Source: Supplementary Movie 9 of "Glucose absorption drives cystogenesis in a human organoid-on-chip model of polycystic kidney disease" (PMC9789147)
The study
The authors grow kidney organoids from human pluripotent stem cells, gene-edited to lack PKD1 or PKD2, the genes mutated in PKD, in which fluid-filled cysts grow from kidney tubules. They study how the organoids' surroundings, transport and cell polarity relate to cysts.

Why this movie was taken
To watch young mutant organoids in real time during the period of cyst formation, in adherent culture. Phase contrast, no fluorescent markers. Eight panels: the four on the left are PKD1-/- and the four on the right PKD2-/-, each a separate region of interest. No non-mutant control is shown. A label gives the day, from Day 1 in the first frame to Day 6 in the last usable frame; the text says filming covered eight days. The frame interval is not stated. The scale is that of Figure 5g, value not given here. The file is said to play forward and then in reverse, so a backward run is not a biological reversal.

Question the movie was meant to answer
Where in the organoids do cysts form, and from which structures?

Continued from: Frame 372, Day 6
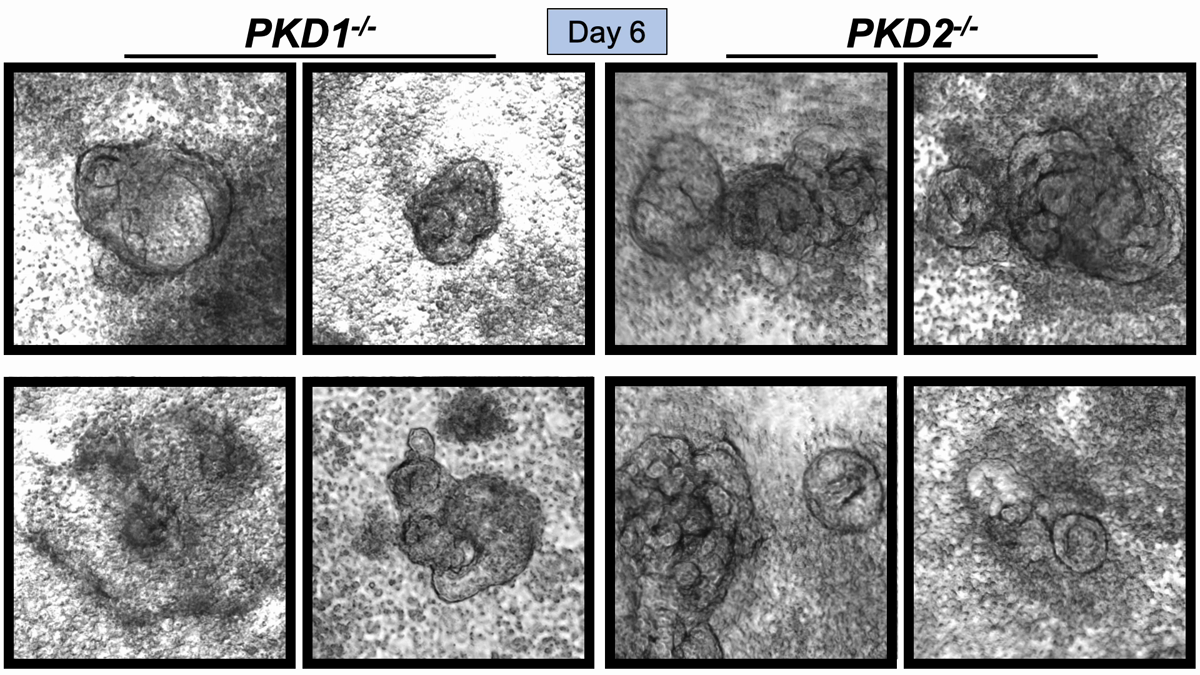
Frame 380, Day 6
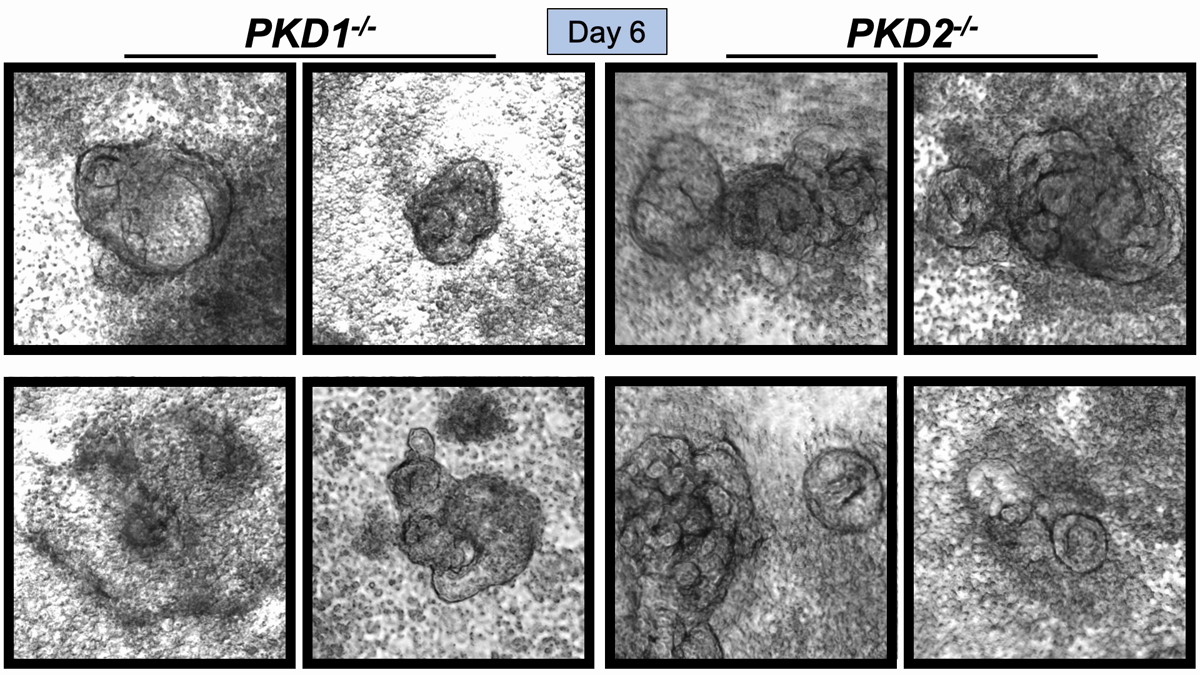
The organoids show no visible change: the rounded PKD1-/- organoid keeps its pale compartment and folds, and the isolated PKD2-/- ring keeps its folded inner body. The stromal cells are equally still, so this is probably the Day 6 time point held during reverse play, and it says nothing about whether the epithelium is secreting, absorbing or leaking fluid.

The small PKD1-/- organoid's internal structure bears on whether it had collapsed by Day 6. Inside a sharp outer wall, its epithelium forms at least one small rounded profile and several paler areas. These could be tubule bends seen end-on or small lumens, and they fit a folded epithelium at least as well as a single deflated sac. Collapse could also crumple a thin wall into folds, so only optical sections or continuous imaging from Day 5 could separate the two.

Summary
These mutant organoids build folded epithelium and expand parts of it locally. Tubule cells enclose a lumen and move solute and water across a sealed wall; polycystin-1 and polycystin-2 normally restrain tubule enlargement. On Days 1–3 the epithelium looped, coiled and rounded up, with no convincing large cyst, although one end of the chain-like PKD1-/- organoid was already enlarging. On Day 4 three PKD1-/- organoids had pale compartments, and PKD2-/- cultures had small nested rings. From Day 6 to Day 8 several PKD2-/- rings widened and lost their inner folds; the one beside a coil roughly doubled in width after Day 4, though its edge blurred. The chain-like PKD1-/- organoid's thin-edged sac grew at every distinct time point, about 2.5-fold in area from Day 4 to Day 8, and ended as a pale crescent around folded tissue. This fits fluid accumulation with wall stretching or proliferation, neither measured here.

Growth was not universal: the rounded PKD1-/- organoid swelled and cleared on Day 4, then returned to near its Day 3 size by Day 6. Each day is one still image, held. Two Day 6 panels repeat earlier images (the chain-like organoid's Day 4, the arc-bearing organoid's Day 5) and carry no Day 6 information. Later backward changes are reverse play.

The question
The movie answers partly. Cysts form locally, often at an organoid's margin, while adjoining epithelium stays compact: the small PKD1-/- organoid on Days 4 and 8, the chain-like one by Day 8, and the PKD2-/- ring beside a coil. The source is folded, tubule-like epithelium in the clearest case: that ring traces back to a folded structure at the coil's edge on Day 2, then a nested ring, then the largest cyst. A second PKD2-/- structure, a hairpin on Day 2, became an oval and a nested ring but grew only modestly until a blurred Day 8 image. Tubule origin is plausible and agrees with earlier organoid work, where cysts arose from tubules and not in isogenic controls [PMC4620584]. Here segment identity is unmarked, podocyte clusters also sit at organoid edges, and one PKD2-/- cyst has no visible attachment. Without non-mutant organoids, this movie cannot tie expansion to polycystin loss.

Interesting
First, PKD2-/- cysts pass through a nested stage, a wall around an inner body (Day 4), which later clears in those that expand. A curled tubule may be unfolding, or a capsule may be swelling around podocytes. The sequence is fairly sure, its meaning is not. Live tubule and podocyte reporters with optical sections would distinguish these.

Second, two PKD1-/- organoids lose a pale compartment or much of it. The rounded one is pale over about half its area on Day 4 and over far less on Day 5, as its outline shrinks; the small one has a bulge on Days 4 and 5, is compact on Day 6 and is a ring on Days 7 and 8. Cysts might leak, and the small one refill, as osmotically inflated Hydra spheroids do [PMC8664257]. Focus changes and a poor stromal match leave me with low confidence in the refilling and moderate confidence in the Day 4–6 shrinkage. Minute-scale imaging with a lumen tracer and tight-junction reporter would catch rupture or resealing.

Third, one PKD2-/- ring enlarges apart from its coil, and no complete ring is evident there in the hazy Day 1 image. It could be a detached segment able to expand alone, or one connected below focus; I am moderately sure of the separation in this plane. Three-dimensional imaging, mosaic labelling and cutting connections would test this.

